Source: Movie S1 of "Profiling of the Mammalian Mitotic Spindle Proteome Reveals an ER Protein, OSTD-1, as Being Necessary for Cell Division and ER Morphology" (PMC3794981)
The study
The authors take proteins found in the mitotic spindle of hamster (CHO) cells, find the matching genes in the worm Caenorhabditis elegans, reduce them by feeding RNAi, and look at early embryos under the microscope. One gene, ostd-1, which encodes a transmembrane protein of the endoplasmic reticulum, is studied in more detail with live imaging.

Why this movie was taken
It is the control embryo to which ostd-1(RNAi) embryos of the same strain are compared. The strain is OD95: GFP-PH(PLC1delta1) marks the plasma membrane (green) and mCherry-HIS-58, a histone, marks the chromatin (red). The exact control treatment is not stated for this movie. There is one panel, showing a single embryo dissected in Shelton's Growth Media and mounted on an agar pad, filmed by spinning disk confocal and cropped. The paper says images were taken every 10 s for all movies; no clock or scale bar is visible in the frames seen.

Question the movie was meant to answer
How do the plasma membrane and the chromatin behave over time in an early control embryo?

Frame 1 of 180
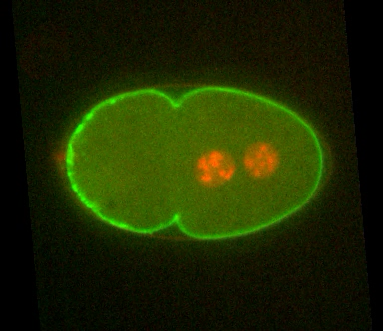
This is a one-cell *C. elegans* zygote in prophase, polarised and about to bring its two parental genomes together. GFP-PH binds PI(4,5)P2 and so outlines the plasma membrane, while mCherry-histone marks the chromatin. Both pronuclei lie on the same side of the constriction, separated by a small gap, so this is the pseudocleavage furrow and not cytokinesis. A faint histone spot at the opposite end is probably a polar body, which makes that end anterior. The pronucleus nearer the furrow should then be the oocyte's, drawn toward the sperm pronucleus by dynein on microtubules from the sperm centrosomes, as known from other work. Histone clumps inside both round pronuclei show chromosomes condensing.

The anterior membrane is thick and patchy, whereas the posterior is thin and smooth. In other studies, actomyosin flows toward the anterior along with the anterior PAR proteins, and the contracting anterior cortex ruffles the membrane; folded membrane would hold more probe per length, so the brightness need not mean more PI(4,5)P2.

Normally the pronuclei meet, centre and rotate, and a spindle shifted posteriorly gives a larger AB and a smaller P1 cell. This control sets the baseline for membrane and chromosome behaviour against which loss of the ER protein OSTD-1 can be judged.

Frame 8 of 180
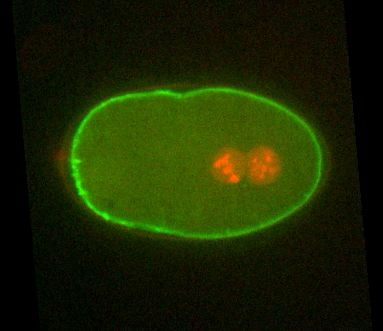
The two pronuclei have met in the posterior half, and the pseudocleavage furrow has relaxed, over about 70 s at the stated 10 s interval. The anterior pronucleus did nearly all the moving and closed the gap early, while its partner stayed put. This supports its being the oocyte pronucleus, probably reeled in by dynein along microtubules from the sperm centrosomes (neither is labelled here). The pair has not yet moved toward the cell centre.

Both furrow tips then withdrew, mostly just after the pronuclei came together, leaving one shallow dent. Regression without division confirms pseudocleavage. In other work, anterior-directed flow subsides and cortical myosin reorganises around this time, which would release the furrow; the membrane's rough patches are now mainly near the anterior pole, consistent with a calmer lateral cortex.

Chromosomes in the oocyte pronucleus have drawn into fewer, tighter clumps, so condensation is advancing. Diffuse histone still fills two separate round nuclei, suggesting that their envelopes remain largely intact.

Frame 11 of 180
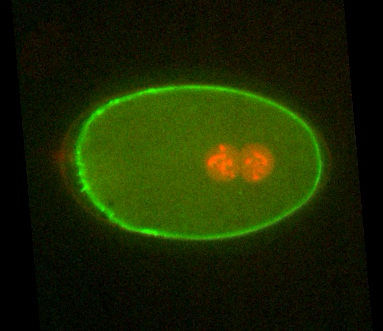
The joined pronuclei have begun centration, bringing both genomes toward the middle of the zygote. After staying nearly still for the first 10 s, they shift anteriorly together by a small but steady step in each of the next two intervals. In other work, dynein pulls on the astral microtubules of the paired centrosomes to drive this. The pair still lies along the long axis, so rotation is not yet evident.

The pseudocleavage furrow has now gone completely. As the waist bulges out to a smooth oval, the anterior membrane draws back from the eggshell and widens the gap there. Cytoplasm is probably returning from the anterior end to the relaxing middle, at constant volume. The retracting membrane carries folds and short spikes that now extend along the anterior flanks, so the earlier idea of a calmer lateral cortex holds only farther back.

Chromosomes in both pronuclei look like thick, curved threads within intact round nuclei, consistent with late prophase.

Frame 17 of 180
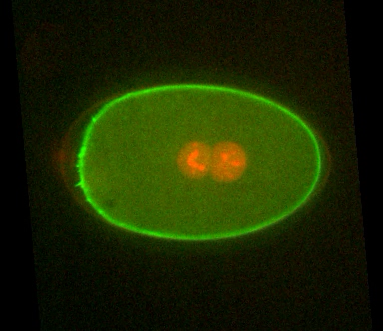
The joined pronuclei are well into centration, carrying both genomes forward by roughly a tenth of the embryo's length in about 60 s, so they now sit just behind the cell centre. They move in small steps throughout, the largest about 40 to 50 s into the interval. The two stay in contact and keep pace, as expected if they are carried as one unit, probably by dynein pulling on centrosomal microtubules. The pair tilts briefly and returns to the long axis, so sustained rotation has not begun. The unlabelled centrosomes probably still lie across the embryo, flanking the junction.

Condensed chromosomes remain as thick curved pieces. Their changing outlines may reflect nuclei turning through the thin optical section, but diffuse histone still fills both nuclei, suggesting intact envelopes.

Along the anterior flanks the membrane smooths, while short spikes and bright patches persist at the flattened anterior pole. In other work, coarse cortical actomyosin foci disperse around this stage, while actin-rich protrusions can carry PI(4,5)P2-probe signal; both could contribute here.

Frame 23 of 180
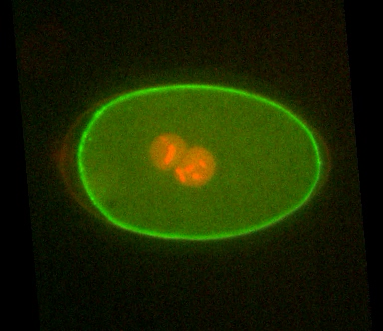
The joined pronuclei have begun rotating while finishing centration, which starts to align the future spindle with the anterior-posterior axis. Over about 60 s the pair travels forward by roughly an eighth of the embryo's length, crossing the cell centre in the first half and ending slightly anterior to it. From about 20 s its axis tilts, reaching some 30 degrees; unlike the earlier brief tilt, this one persists and grows. If the unlabelled centrosomes flank the junction, they are about a third of the way to the long axis. In other work, cortical and cytoplasmic dynein pulling on astral microtubules drives both movements.

Chromosomes now look like short, thick rods, while diffuse histone still fills both separate nuclei, so their envelopes probably remain largely intact.

At the anterior pole, the membrane loses its spikes, and bright patches fade to a nearly even outline. Filopodia or folds have probably been withdrawn as the cortex calms. A few puncta just inside could be internalised membrane or folds cut by the section.

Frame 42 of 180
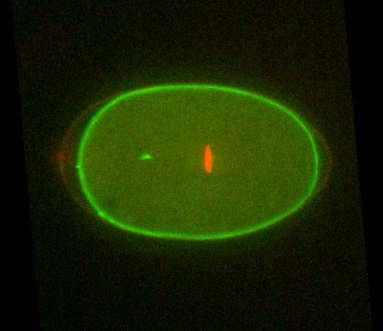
The zygote has entered mitosis and reached metaphase in about 190 s, combining both parental genomes on one spindle. The nuclear envelopes become permeable between about 30 and 60 s, when the pronuclei lose most of their diffuse histone while the chromosomes stay condensed. The two chromosome groups are still apart then, but form one cluster by about 100 s, an uneven tilted plate by 130 s and a compact plate by 190 s. The unlabelled spindle microtubules and motors probably drive this congression.

The plate ends nearly perpendicular to the long axis, so the spindle has completed its alignment. In the last 60 s it also shifts posteriorly to just behind the cell centre. In other work, PAR polarity strengthens posterior cortical dynein pulling, preparing an unequal division.

The membrane forms no furrow yet. PH-positive bodies recur deep in the anterior cytoplasm, favouring internalised membrane or long tubular invaginations over the shallow folds considered earlier.

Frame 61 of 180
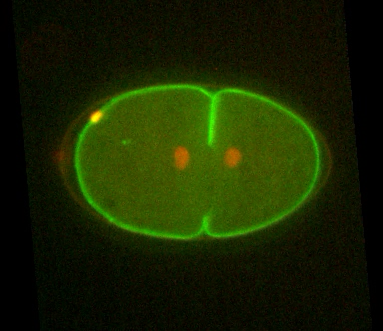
The zygote separates its duplicated genome, then begins unequal cytokinesis while rebuilding two nuclei. Sister chromatids part within about 20 s. Their separation slows after 90 s, ending at roughly a fifth of the embryo's length. Between about 40 and 130 s the two sets swing repeatedly to opposite sides, tilting the line between them by up to about 10 degrees each way, and then settle. This fits the spindle rocking attributed to posterior cortical dynein in other work, although images 10 s apart cannot give its period.

The furrow becomes clear by 120 to 130 s, between the chromosome sets and just behind the cell centre, which predicts a larger AB. One side advances much faster as a double sheet of membrane. Actomyosin, probably activated by RhoA under spindle signals, would pull it in; such lopsided closure is normal in this embryo.

From about 160 s the chromatin swells, dims and rounds, indicating decondensation and probably envelope reassembly.

A body carrying both histone and PH signal appears at the anterior flank, probably the second polar body. Its faint signal shifted from near the pole, perhaps carried into focus by cortical rotation.

An internal PH body shrinks but persists throughout. Membrane tubes pulled in by spindle forces last at most about 25 s in myosin-depleted embryos (PMC2924899), so internalised membrane is likelier.

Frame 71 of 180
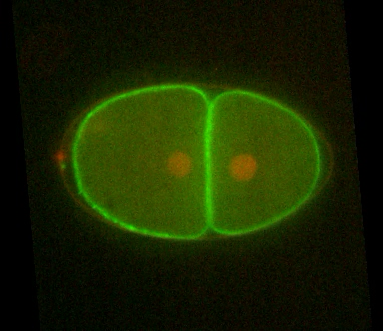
The embryo completes furrow ingression and becomes an unequal two-cell embryo. About half of its width is still open at the start, but the two furrow sides nearly meet by 20 s and form a continuous partition by 30 s. The lagging side contributes substantially to this last step. The oblique partition then straightens, probably as cortical tensions balance across it. It carries two apposed membranes, which helps explain its strong PH signal; it does not show whether abscission is complete. AB is longer than P1, confirming the predicted asymmetry.

Both daughter nuclei swell into round, evenly histone-filled spheres, so they are entering interphase. Chromatin decondensation and import through rebuilt nuclear pores probably drive this, diluting the histone signal. P1's nucleus also moves away from the partition.

Late on, AB's anterior membrane regains small spikes and patches while P1 stays smooth, perhaps reflecting renewed actin activity. The polar body's flicker is a focus effect, so the slight nuclear size difference is unreliable.

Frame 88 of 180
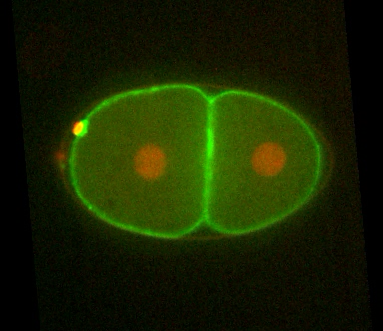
Both daughter cells are growing and centring their interphase nuclei, probably while replicating DNA, since in other work these early cycles lack clear gap phases. Over about 170 s each nucleus widens by roughly a quarter to a third, implying at least doubled volume. AB's nucleus does most of this in the first 80 s, whereas P1's pauses and gains most after about 110 s, partly perhaps because it comes back into focus. Histone stays even and brightens, by about 40% in AB and 25% in P1, so import of histone probably now outpaces the growth in volume, although focus limits this reading.

The nuclei also retreat from the partition, nearly doubling their distance. P1's slows near its cell's middle by about 140 s, while AB's continues steadily toward its own. Dynein pulling on microtubules from the nucleus-bound centrosomes, both unlabelled, could drive this.

The partition bows briefly into AB, then flattens, perhaps as pressures and cortical tensions equalise. AB's anterior cortex sends short PH-positive spikes inward intermittently. The second polar body returns to focus, its histone core against AB's PH-rich membrane, with no clear engulfment.

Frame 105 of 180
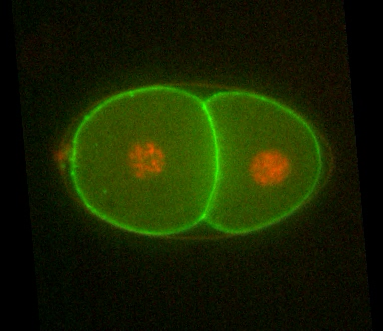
AB enters mitotic prophase ahead of P1, so the two daughters' cell cycles have fallen out of step. AB's histone is even for the first 60 s, turns grainy by about 90 s and resolves into thick clumps and threads by 110 to 140 s. P1's chromatin only becomes faintly mottled at the end, while its nucleus is still growing. In other work, PAR polarity gives AB more PLK-1 and nuclear CDC25, and P1 a stronger replication checkpoint, which together produce this lag. AB's chromosomes still fill a round territory, so its envelope is probably largely intact.

AB also rounds up: its partition with P1, nearly flat until about 90 s, bows progressively into P1 and becomes thinner and sharper. AB's cortical tension and internal pressure probably rise as it approaches division, while P1 remains softer. The sharpening could also mean that the partition now stands more upright in the optical section.

AB's nucleus has reached its cell's middle, completing centring.

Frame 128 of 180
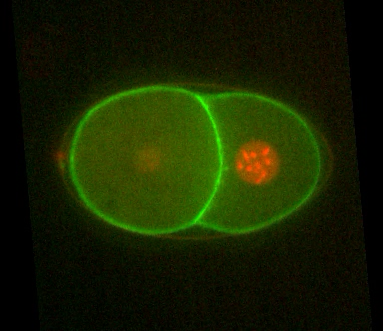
AB is probably entering mitosis, while P1 follows through prophase. By about 120 to 150 s AB's diffuse histone has faded around a few compact chromosomes, several at the edge of the nuclear territory, suggesting that its envelope is becoming permeable. By 230 s only a blurred patch remains. AB's chromosomes have most likely left the optical section, perhaps on a spindle tilted in depth, so I cannot tell prometaphase from metaphase.

P1's mottled chromatin resolves into threads by about 120 s and short rods by 230 s, inside a sharply bounded sphere still filled with diffuse histone, so its envelope is probably largely intact. Its nucleus also shifts toward AB, mainly between 80 and 120 s. In other work, dynein pulls P1's nucleus-centrosome complex toward the cell contact as it rotates; the rotation is not visible here.

AB bulges further into P1 and its anterior membrane loses its spikes, supporting mitotic rounding under a tenser, smoother cortex.

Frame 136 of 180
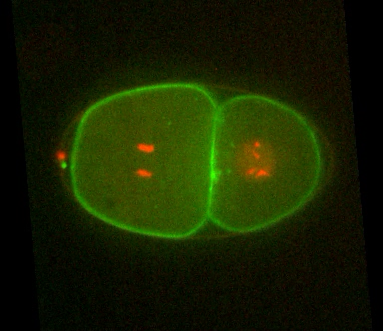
AB enters anaphase while P1 goes through nuclear envelope breakdown, roughly 150 to 180 s behind AB's. At 30 s AB's chromosomes form a compact rosette, probably a metaphase plate seen end-on, so the spindle was pointing in depth, which supports the earlier guess. The sister sets appear one behind the other at 40 s, are side by side by 50 s, then move apart more slowly, so the spindle probably tipped into the optical section as the chromatids parted. It lies across the embryo, as expected for AB.

AB's anterior membrane and its partition with P1, both at its division equator, flatten from about 40 s, and the bulge into P1 disappears. Equatorial actomyosin may be starting to contract, while spindle elongation could also stretch AB sideways; no furrow is visible yet.

P1's nucleus loses diffuse histone at 70 to 80 s, around condensed chromosomes. PH-positive bodies at and behind the partition may include the first division's midbody remnant, which P1's lineage inherits in other work.

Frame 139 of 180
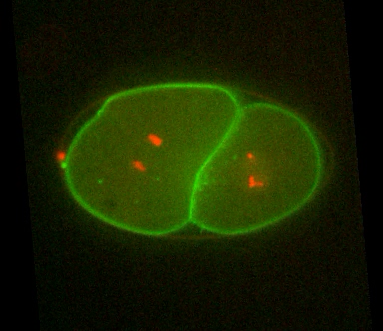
AB's late anaphase spindle and the whole cell are skewing within the eggshell, as furrowing probably begins. Over 30 s the line joining the sister chromosome sets tilts by about 30 degrees and lengthens by about a fifth. AB's flank on one side advances posteriorly past P1, while its opposite half moves toward the anterior shell. The straight partition becomes an oblique S. In other work, this skew helps place ABa anterior and ABp dorsal-posterior, setting the dorsal-ventral axis. An elongating spindle too long for the confined width is a likely cause, perhaps helped by cortical flows.

A PH-bright spot at 10 s becomes a small dent in AB's anterior-lateral membrane. It lies near the tilted spindle's equator, roughly opposite the partition's bend, so actomyosin is probably starting a furrow there, supporting the earlier suspicion.

P1 has lost nearly all its diffuse nuclear histone. Its condensed chromosomes remain scattered, consistent with prometaphase, and shift sideways as P1 deforms.

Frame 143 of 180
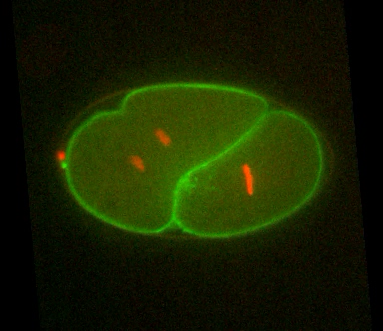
P1 completes chromosome congression while AB begins telophase and furrows. P1's scattered chromosomes form an uneven plate within 10 s; a trailing piece remains near it until about 20 s, and the plate is compact by 30 to 40 s. Kinetochore microtubules and motors probably gather them. The plate lies nearly across P1's long axis, so its unlabelled spindle is already close to anterior-posterior, as unequal P1 division requires.

AB's sister chromatin sets move about a fifth farther apart, broaden and dim, probably as decondensation begins, although focus could contribute. Their axis tilts another 10 to 15 degrees as AB slides farther past P1.

AB's anterior-lateral dent becomes a stepped furrow, confirming ingression. The partition's bend also sharpens, and the spindle's equator passes through both sites, so the bend is probably the furrow's other side pulling P1's attached membrane with it. PH-positive tufts persist on P1's side there; these could be membrane folds as well as midbody remnant.

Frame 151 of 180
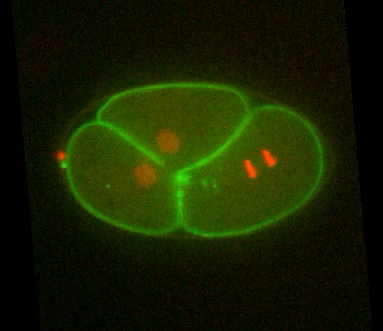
AB is nearing the end of cytokinesis while P1 starts anaphase. AB's furrow deepens very unequally: the outer side is a double membrane sheet by 30 s and by 80 s has grown between the daughter nuclei across about three-quarters of the gap. The bend against P1 barely advances, perhaps because P1's attached membrane resists it. A small opening remains.

AB's chromatin rounds into two evenly dim nuclei, supporting decondensation and probably envelope rebuilding. The skew partly relaxes as the presumptive ABp slides forward and the internuclear axis swings back about 10 degrees, so some of the tilt was probably elastic strain from the elongated spindle.

P1's plate holds until about 50 s, shifting posteriorly and tilting; its sisters are apart by 60 s. Anaphase lags AB's by roughly 160 to 170 s, close to the envelope-breakdown lag, so P1's delay arose mostly before mitosis. The membrane tufts at the bend compact into a bright knot, with puncta deeper in P1, possibly internalised membrane or midbody remnant.

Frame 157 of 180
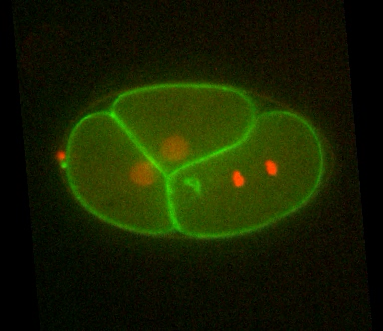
AB completes furrow ingression, making a three-cell embryo, while P1 continues anaphase. The outer membrane sheet reaches the P1 contact by about 10 to 20 s, leaving continuous boundaries that meet in a Y. Abscission cannot be judged. Both AB daughter nuclei enlarge and stay diffuse, consistent with interphase import. ABp now slides posteriorly against P1 and the internuclear axis swings about 15 degrees toward the long axis, so the forward slide noted earlier was temporary.

P1's sister chromatid sets move about 60% farther apart and compact. The posterior set sways more than the anterior one, then settles, as expected if posterior cortical dynein pulls harder, the mechanism known from P0. The spindle lies slightly posterior, favouring a larger EMS and smaller P2, though no furrow is visible.

The PH-positive knot pulls free of the junction and, with the deeper puncta, is a curved body inside P1 by 50 to 60 s. This favours internalised membrane over simple folds. In other work, uptake of the first midbody follows the onset of P1 furrowing by 7±4 min (PMC5087666), so with no furrow yet, a midbody cargo would be early.

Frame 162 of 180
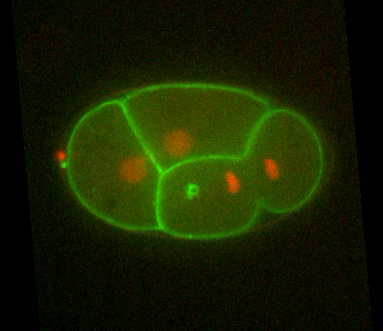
P1 begins cytokinesis, committing its spindle's posterior offset to an unequal split. Its free side dents by 10 to 20 s, when the membrane against ABp also bends into a sharp corner; together they narrow the opening to roughly half the cell's width by 50 s. The furrow passes between the chromosome sets, with the presumptive EMS larger than P2, as predicted. Unlike the bend in AB's division, the attached side here ingresses well: ABp's membrane follows it inward, filling the wedge. Equatorial actomyosin probably pulls both sides.

The sister sets separate by only another fifth, mostly through the anterior set moving, and broaden into bars, so anaphase is slowing. From about 30 s they also dim, by roughly a fifth, as they widen, so decondensation is probably starting.

The PH body becomes a hollow ring with a tuft inside the EMS side, strengthening the case for an internalised vesicle. A daughter cell takes up the first midbody in other work (PMC5087666), but none is labelled here.

ABa and ABp nuclei move away from their shared partition, probably centring.

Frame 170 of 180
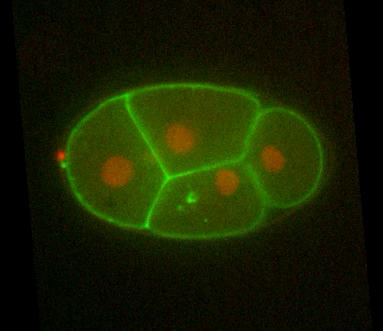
P1 completes furrow ingression, producing a four-cell embryo of ABa, ABp, EMS and the smaller P2. Membrane from the free side nearly reaches the corner against ABp by 40 to 50 s, and the partition looks continuous by 70 s. It stays blurred, probably because it slants through the section; abscission cannot be judged.

The two new chromatin masses broaden, dim and round up together, so decondensation and probably envelope rebuilding are under way. ABa's and ABp's nuclei keep growing in interphase, and ABa's continues toward its cell's middle.

EMS's bowed boundary with ABp flattens while EMS spreads anteriorly beneath ABa, fitting loss of mitotic rounding and a new tension balance. ABp and EMS now both touch P2, contacts that carry Notch and Wnt signals, respectively, in other work.

The PH ring's tuft becomes a separate punctum by 70 s, probably by vesicle fission. Phagosomes normally lose PI(4,5)P2 early, so the lasting signal could come from enclosed membrane.

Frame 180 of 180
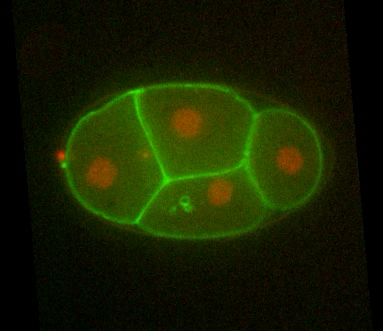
The four-cell embryo is in interphase, with each cell rebuilding and positioning its nucleus. The EMS and P2 nuclei become rounder and enlarge slightly, and P2's moves steadily from the partition toward its cell's middle. EMS's nucleus shifts anteriorly by less. ABa's nucleus passes toward the anterior and ABp's toward the free surface, probably pulled by dynein on centrosomal microtubules. Histone stays even everywhere, so no cell shows prophase.

The cells also rearrange: ABa's outer contact with ABp shifts posteriorly, EMS creeps farther beneath ABa, and ABp's posterior shoulder flattens away from the eggshell, probably as cortical tension and adhesion rebalance.

A faint histone-PH body, at first blurred beside the ABa–ABp partition, lies clear of it, apparently within ABa, from about 40 s and sharpens late. It could be the second polar body, which AB cells normally engulf about 5 min after the four-cell stage in other work (PMC11581207); depth is unknown, so uptake is likely but not shown. The separate spot outside the anterior pole may be the first.

EMS's PH ring persists while its satellites come and go, so focus may explain the fission I inferred.

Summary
The embryo couples chromosome segregation to polarised membrane remodelling, turning one zygote into four cells. Times assume 10 s per frame. The pronuclei meet by about 30 s as the pseudocleavage furrow relaxes, then centre by about 220 s while starting to rotate, probably under dynein pulling on unlabelled microtubules. Their envelopes become permeable at 250 to 280 s. Both parental genomes form one compact, transverse metaphase plate by about 380 to 410 s, and sister chromatids separate by 430 s, followed by repeated spindle rocking. The posteriorly shifted spindle predicts the furrow, clear by 540 s and closed by 630 s, leaving a larger AB and smaller P1. PAR-dependent dynein forces explain this shift in other work.

AB enters prophase first (chromatin grainy by about 960 s) and begins anaphase near 1,310 to 1,320 s. P1 follows at about 1,480 s, roughly 160 to 170 s later. AB skews inside the shell, placing ABp over P1, and its furrow closes by 1,520 s. P1 divides unequally into EMS and P2 by 1,680 s. All four nuclei remain in interphase at 1,790 s.

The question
The chromatin condenses, congresses, segregates and decondenses in each division. The plasma membrane is first ruffled anteriorly, smooths before mitosis, furrows between the separating chromosome sets and forms continuous partitions. Frames 1 to 71 show the first cycle, frames 97 to 157 AB's, and frames 105 to 170 P1's. I saw no persistent chromatin bridge or furrow regression after cytokinesis.

The movie answers the question clearly for one embryo in one optical plane, but only partly for control embryos generally. AB's metaphase lies largely in depth, abscission cannot be judged, and the control treatment is unstated. The effect of losing OSTD-1 needs the matched RNAi movies.

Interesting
First, PH-positive tufts at the AB–P1 contact become a knot, then a ring inside P1 and EMS that lasts to the end. This could be internalised membrane, perhaps around a midbody remnant. I am fairly sure of the internalisation and unsure of the cargo: the body is inside P1 before P1 furrows, whereas uptake of the first midbody came 7±4 min after furrow onset in other work (PMC5087666). Label the midbody (for example with ZEN-4 or NMY-2), take z-stacks, and block engulfment with ced-1 or ced-10 loss.

Second, AB's furrow barely advances against P1, whereas P1's furrow draws ABp's membrane inward. The difference is clear here, but its cause is a guess: neighbour stiffness, adhesion or local actomyosin. Myosin imaging, laser ablation of cortex and reduction of E-cadherin (HMR-1) would separate these.

Third, PH-positive bodies lie deep in the zygote's anterior cytoplasm around metaphase (frame 42), and one persists, shrinking, for more than four minutes. Membrane tubes pulled inward by spindle forces last at most about 25 s in myosin-depleted embryos (PMC2924899), so endocytic membrane is likelier, though I hold this only moderately. Fast z-stacks, endosome markers, and depletion of dynamin (DYN-1) or the force regulators GPR-1/2 would test this.

